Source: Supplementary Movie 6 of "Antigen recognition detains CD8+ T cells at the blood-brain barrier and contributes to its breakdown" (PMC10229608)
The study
The authors use cultured mouse brain endothelial cells as a model of the blood-brain barrier, and live mice, to test how antigen presentation by the endothelium affects CD8+ T cells.

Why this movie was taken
To compare two kinds of endothelial cell in one monolayer. Primary mouse brain endothelial cells from Lifeact-GFP mice (green, actin reporter) can present antigen on MHC class I; unlabelled cells from B2M-knockout mice cannot. The monolayer was stimulated with TNF-α/IFN-γ and, as the label says, pulsed with SIINFEKL, the peptide that OT-I T cells recognise. In vitro activated OT-I effector T cells were passed over it in a flow chamber; the red cells are probably these (tdTomato), though the paper does not state the label for this movie. Grey is phase contrast. The yellow arrow probably marks flow direction. By the general protocol, shear is low (0.1 dyn/cm²) for 5 min, then 1.5 dyn/cm², with images every 10 s. Single panel; printed clock 00:00 to 59:50 (read as min:s). Scale bar 100 µm.

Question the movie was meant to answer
How do the T cells behave on the green and the unlabelled endothelial cells, and does either kind of endothelial cell change over the hour?

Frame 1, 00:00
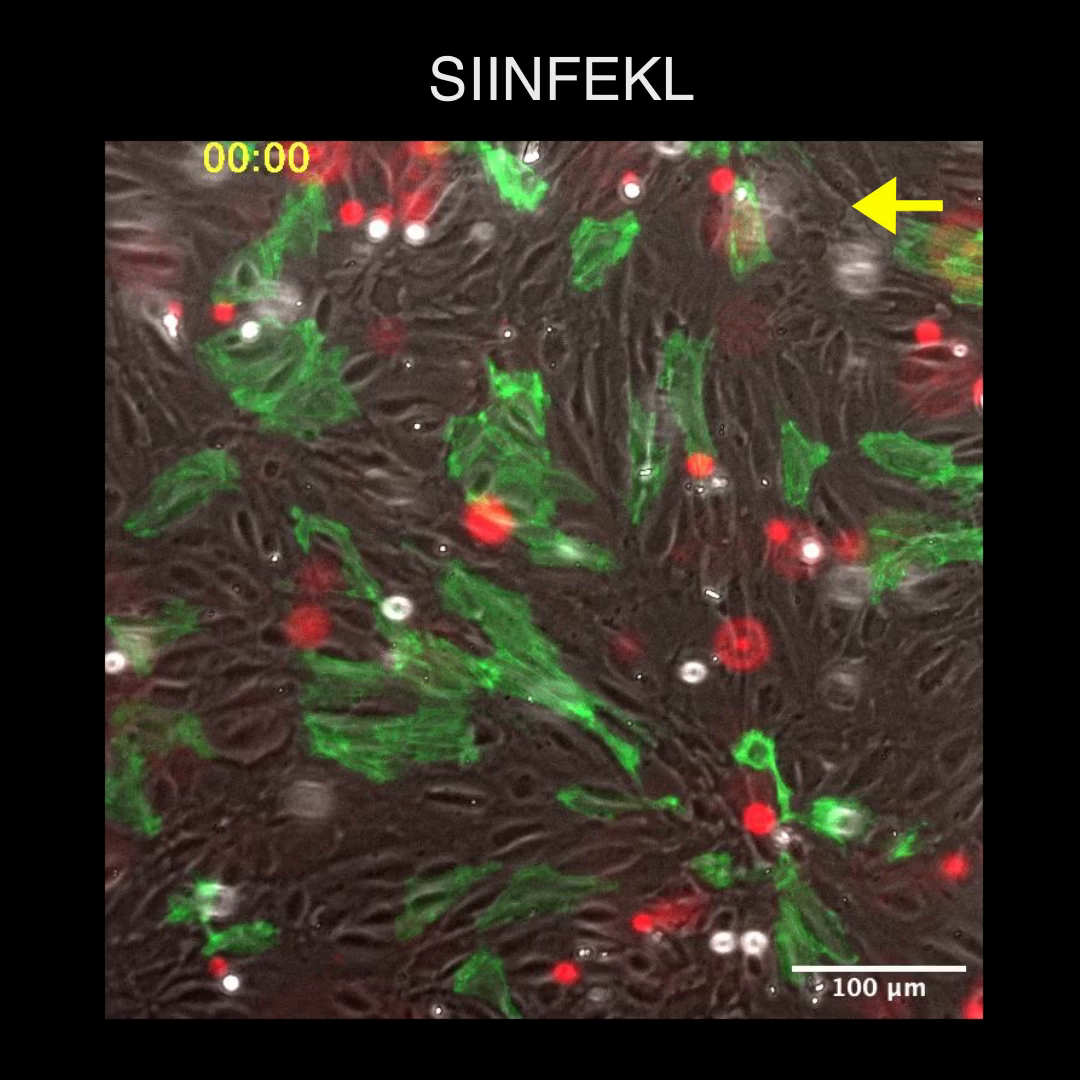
Brain endothelial cells form the wall that T cells must cross to enter the brain, and this monolayer mixes two kinds. Lifeact-GFP cells can load SIINFEKL onto MHC class I. Their unlabelled B2M-knockout neighbours lack the light chain that stabilises class I at the surface, so they should be nearly invisible to the OT-I receptor. TNF-α/IFN-γ typically raises ICAM-1 and VCAM-1, and class I where it can assemble, so both kinds should capture T cells, but only one should show them antigen. In other work, effector CD8+ T cells arrest through integrins, then polarise and crawl, while antigen recognition can stop them and trigger killing. The mosaic separates adhesion from recognition under the same flow.

At the start the layer looks largely continuous. Most GFP cells lie flat and spread, with Lifeact-marked actin bundles, as scattered islands among elongated knockout cells. A few are already narrow or compact, including one ring-shaped cell on a thin stalk, so later rounding must be judged against this baseline. The presumed tdTomato T cells are round and unpolarised. Several are blurred discs, probably still above the monolayer. They lie over both endothelial types, with no preference evident yet.

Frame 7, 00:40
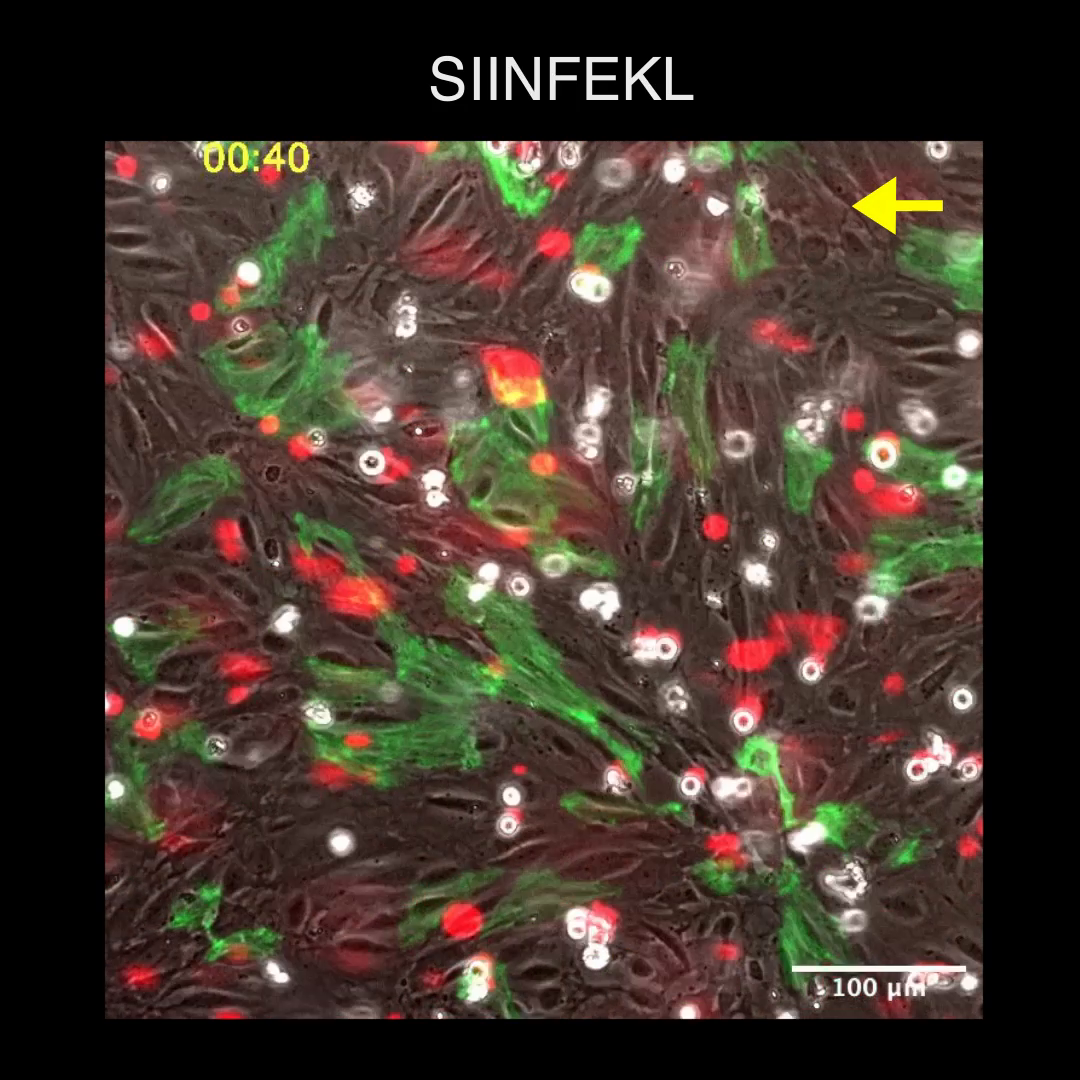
The T cells are accumulating on the endothelium, in what is probably the low-shear loading phase, when drag is weak enough for cells to sink and touch the wall. At 00:10 many presumed tdTomato cells are smeared along the arrow's axis, supporting it as the flow direction. By 00:40 far more round, phase-bright cells lie in focus, singly or in small clumps. Many lack a matching tdTomato image, perhaps because they move between channel exposures.

Most T cells are still passing, but a few have begun to hold. One over knockout endothelium keeps its position from 00:20 to 00:40, and another nearby does so for the last 10 s. Capture therefore does not appear to need peptide recognition, consistent with integrins binding cytokine-induced ICAM-1 and VCAM-1, although slow settling could look similar so briefly. No clear spreading or crawling is visible yet.

Lifeact-GFP cells keep their outlines and actin bundles, including the stalked ring-shaped cell, so neither endothelial type has visibly responded.

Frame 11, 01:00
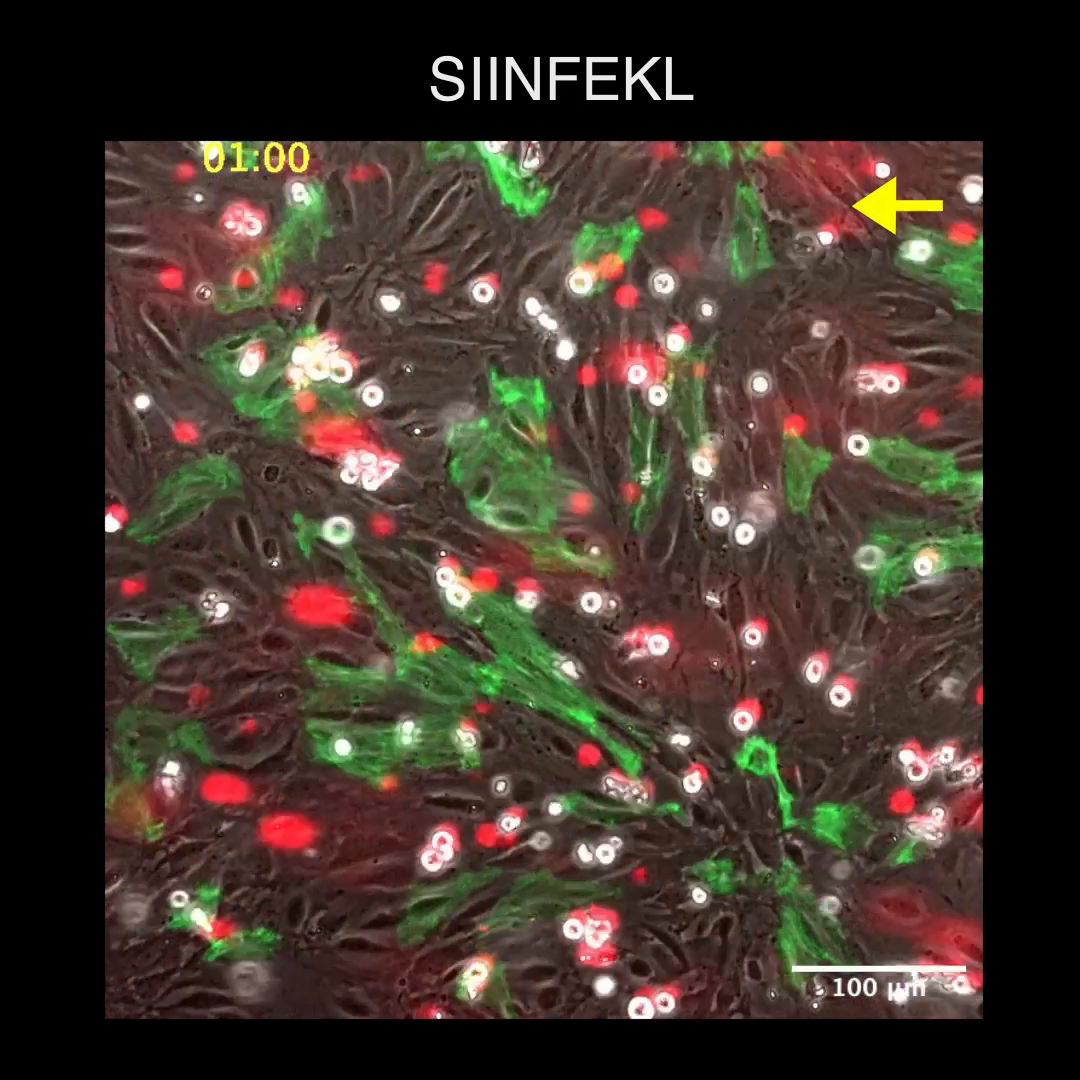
The endothelium is converting passing T cells into held ones. Several round cells keep almost the same place from 00:40 to 01:00, among them one beside the stalked ring-shaped Lifeact-GFP cell, one just upstream over knockout endothelium, and one at the edge of a compact GFP island. Twenty seconds without drift makes slow settling less likely for these cells and favours adhesion, probably through integrins. Holding on both genotypes still argues that first capture does not require antigen.

More phase-bright cells now carry a closely paired tdTomato signal, as expected if they stay put between channel exposures, which supports the earlier explanation. Other cells and clumps appear or vanish within 10 s, so delivery continues and local crowding says little about preference yet.

The held T cells remain round, without a visible leading edge, so crawling has not begun. Lifeact-GFP outlines and actin bundles are unchanged, and the knockout layer looks intact.

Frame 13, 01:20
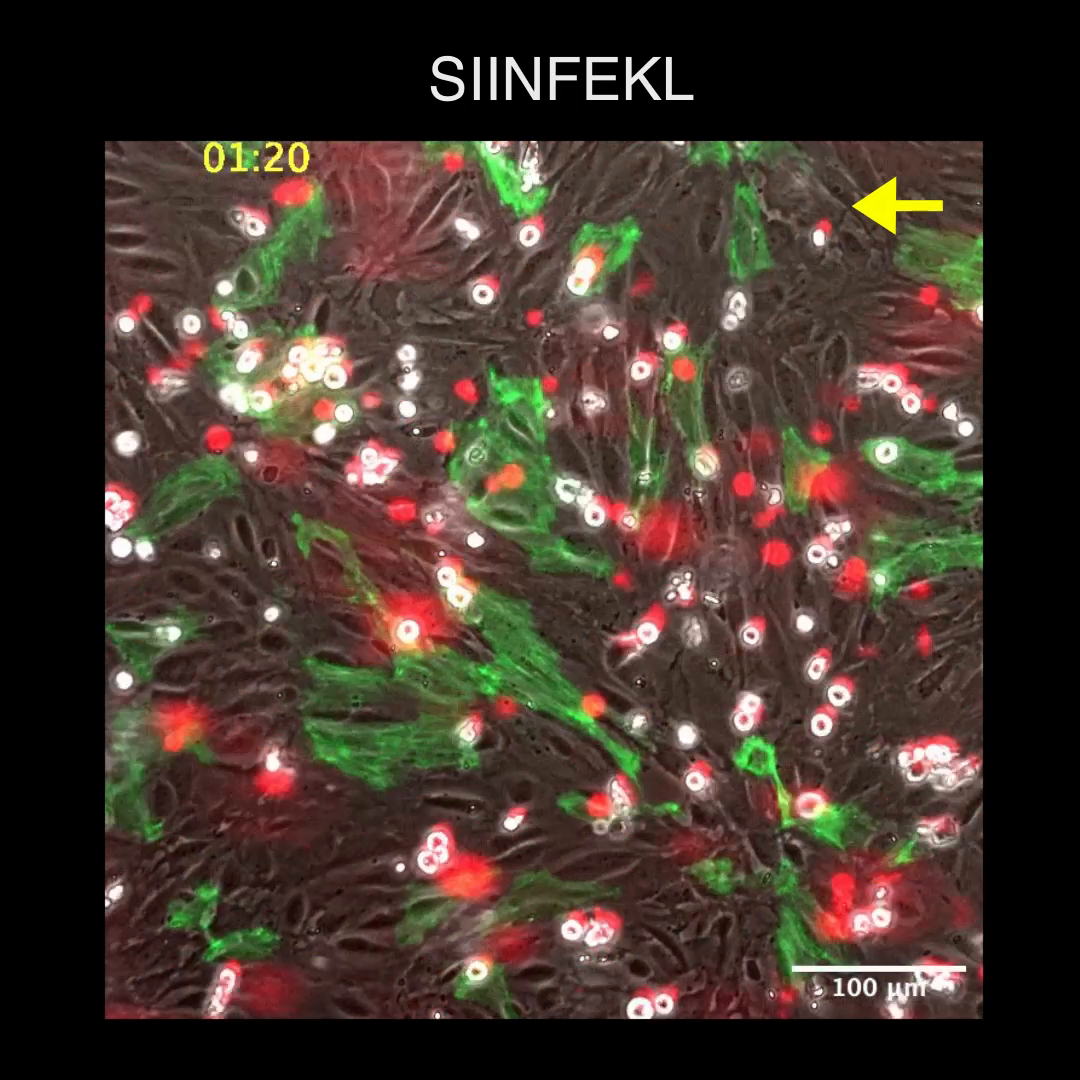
The T cells are sorting into a firmly held set and a passing set, and contact with either endothelial type does not guarantee capture. Over knockout endothelium, a clump, a small triplet and several single cells keep their places throughout these 20 s; some have now held for at least 40 s. On Lifeact-GFP endothelium, the pair at the end of the long spindle-shaped cell and the cluster on another island also persist, and more cells gather around that cluster. Yet two of three round cells on one broad GFP island are gone within 10 s, while the third remains. Integrin bonds probably decide who stays, with bond strength or local ICAM-1/VCAM-1 varying from contact to contact.

The held cells still look round. Their tdTomato signal is displaced to a similar side in many cells, so this is probably an offset between channels, not a leading edge.

Lifeact-GFP actin bundles and the knockout layer show no clear response, so recognition has no visible consequence yet.

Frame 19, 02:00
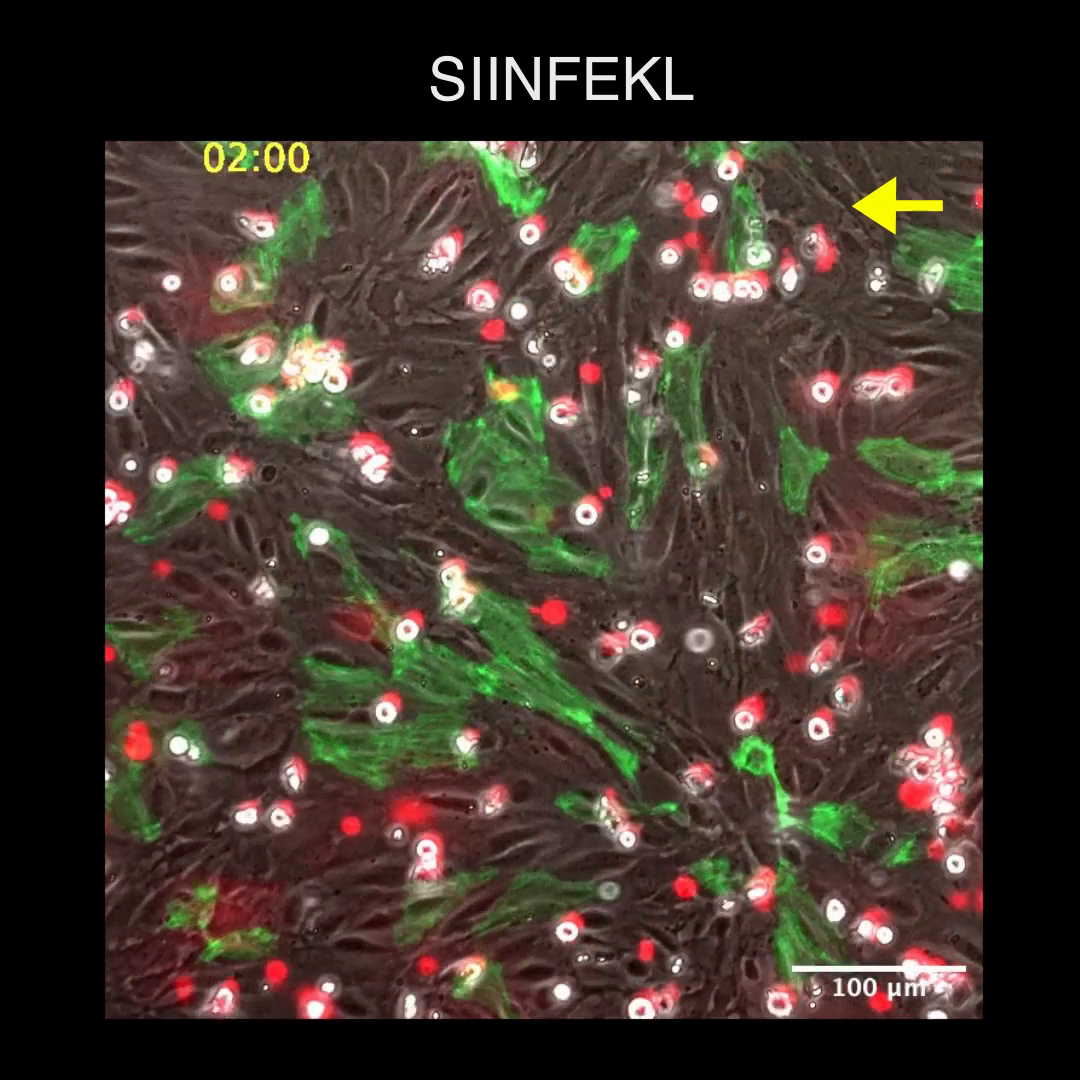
The first held T cells appear to be starting to flatten, and they are doing so over knockout endothelium. One presumed tdTomato cell upstream of the stalked ring-shaped Lifeact-GFP cell and another downstream of it keep their places but lose their bright phase halo and become greyer and irregular, the first by 01:30, the second by 02:00. A rounded cell scatters light into a halo, so its loss suggests spreading, probably through integrin-driven actin remodelling rather than antigen recognition, although a focus change could contribute. Neither cell has moved away, so crawling is not yet established.

Capture continues on both sides of the mosaic. A row of T cells lands beside the tip of a narrow GFP cell by 01:30 and largely stays, while the cluster on the GFP island and the pair on the spindle-shaped cell also hold. Adhesion remains reversible: the triplet is down to about two cells.

Lifeact-GFP outlines and bundles are unchanged, so 40 s or more of contact with antigen-competent cells has produced no visible endothelial response.

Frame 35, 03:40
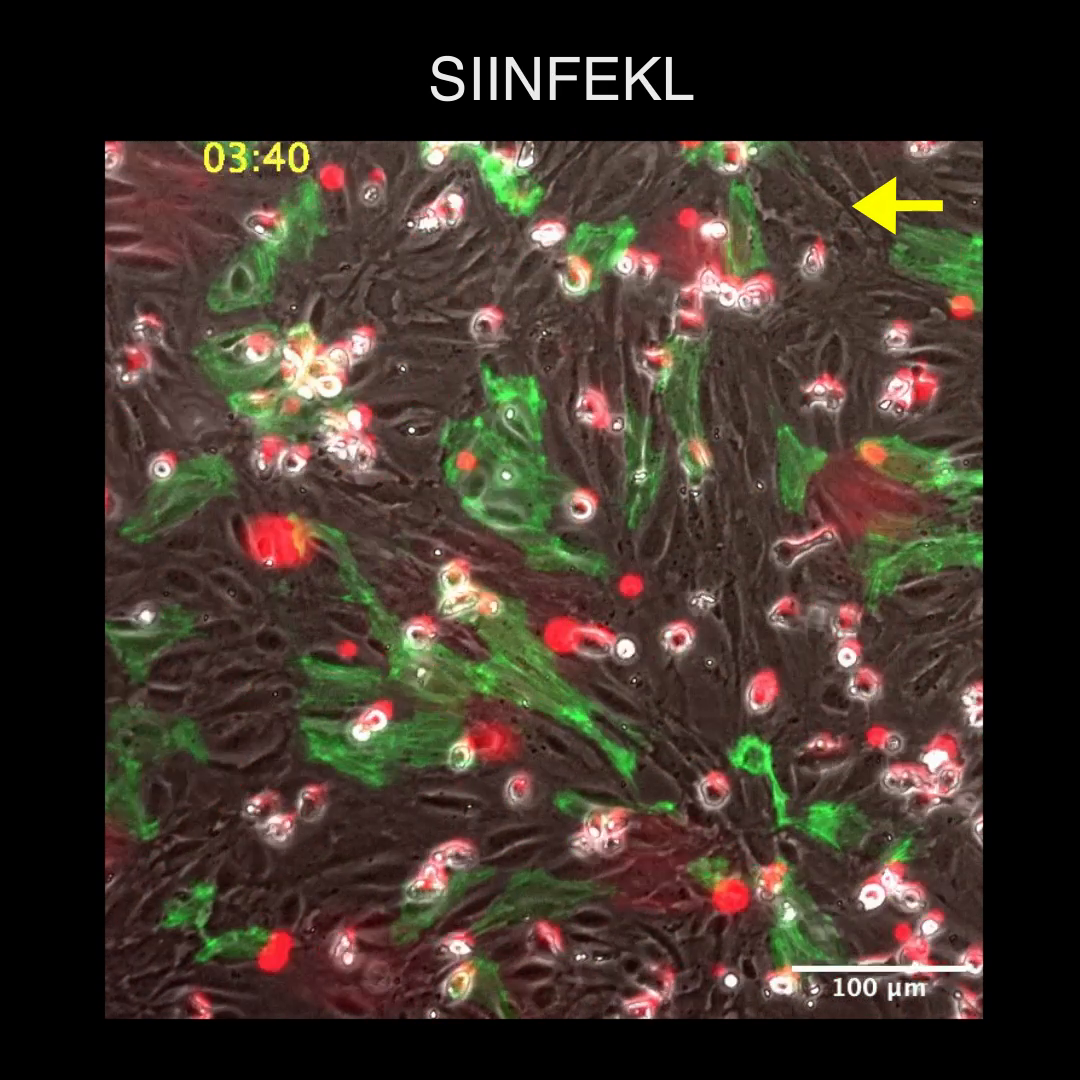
The T cells have moved from arrest into spreading and crawling, which is clearest over knockout endothelium. One moves steadily upstream, about 20 µm in 100 s. Near the stalked ring-shaped Lifeact-GFP cell, one loses its halo by 02:20 and travels a similar distance, mainly across the flow. A neighbour flattens and shifts the opposite way, while the downstream cell also creeps upstream. These differing paths, with the GFP cells fixed, rule out passive drift and settle the earlier doubt about crawling. The T cells probably use LFA-1 on ICAM-1 with actin-driven protrusion; in other work, this integrin pair supports crawling against flow. Neither crawling nor capture visibly requires antigen here.

Some T cells on Lifeact-GFP endothelium stay nearly in place, including those on the spindle-shaped cell and the crowded island. Antigen recognition could be stopping them, but crowding or slower polarisation could do the same, and others on GFP cells shift. Lifeact-GFP outlines and bundles show no sustained change, and the knockout layer remains intact, so early contact has not visibly injured either type.

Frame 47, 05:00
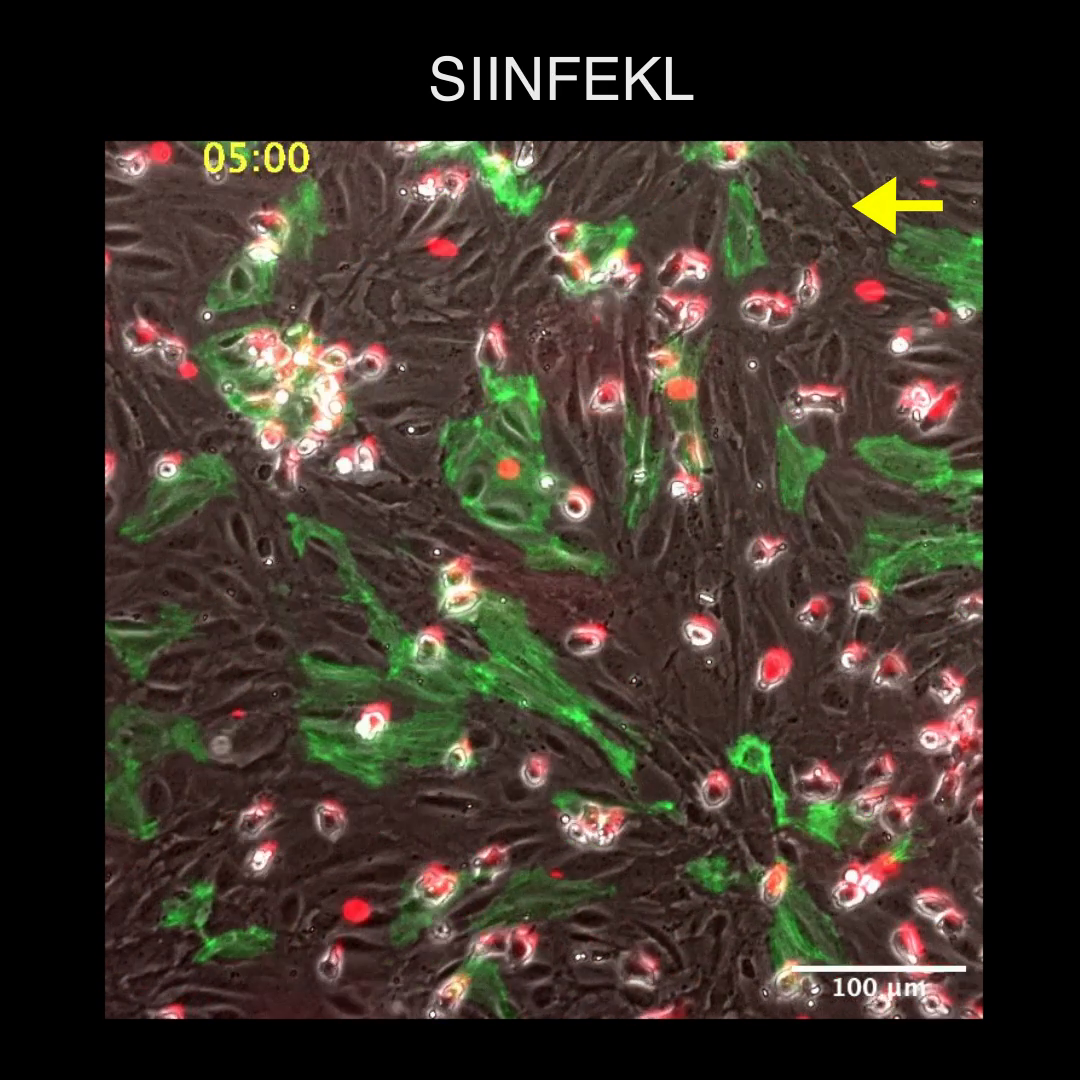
The crawling T cells are now going through shape cycles, and a contrast between the two endothelial types may be emerging. Over knockout endothelium, a stretched, dumbbell-shaped cell steadily draws in its long upstream end and moves about 20 µm downstream, consistent with actomyosin contraction freeing a tail. Several others nearby travel roughly 15–20 µm upstream, and one of them reaches the margin of a GFP cell.

On Lifeact-GFP endothelium, several T cells hardly move, including those on the spindle-shaped cell and the broad island. More now crowd onto the large clustered island and one small, compact GFP cell. SIINFEKL recognition may be acting as a stop signal, but T cell–T cell contact or uneven landing could also build clusters, and some cells over knockout endothelium stay put too.

Passing cells look stretched along the flow at 05:00, perhaps because the shear increase is starting. Actin bundles and outlines in the GFP cells remain stable, and the knockout layer stays intact, so crowding has not visibly injured either.

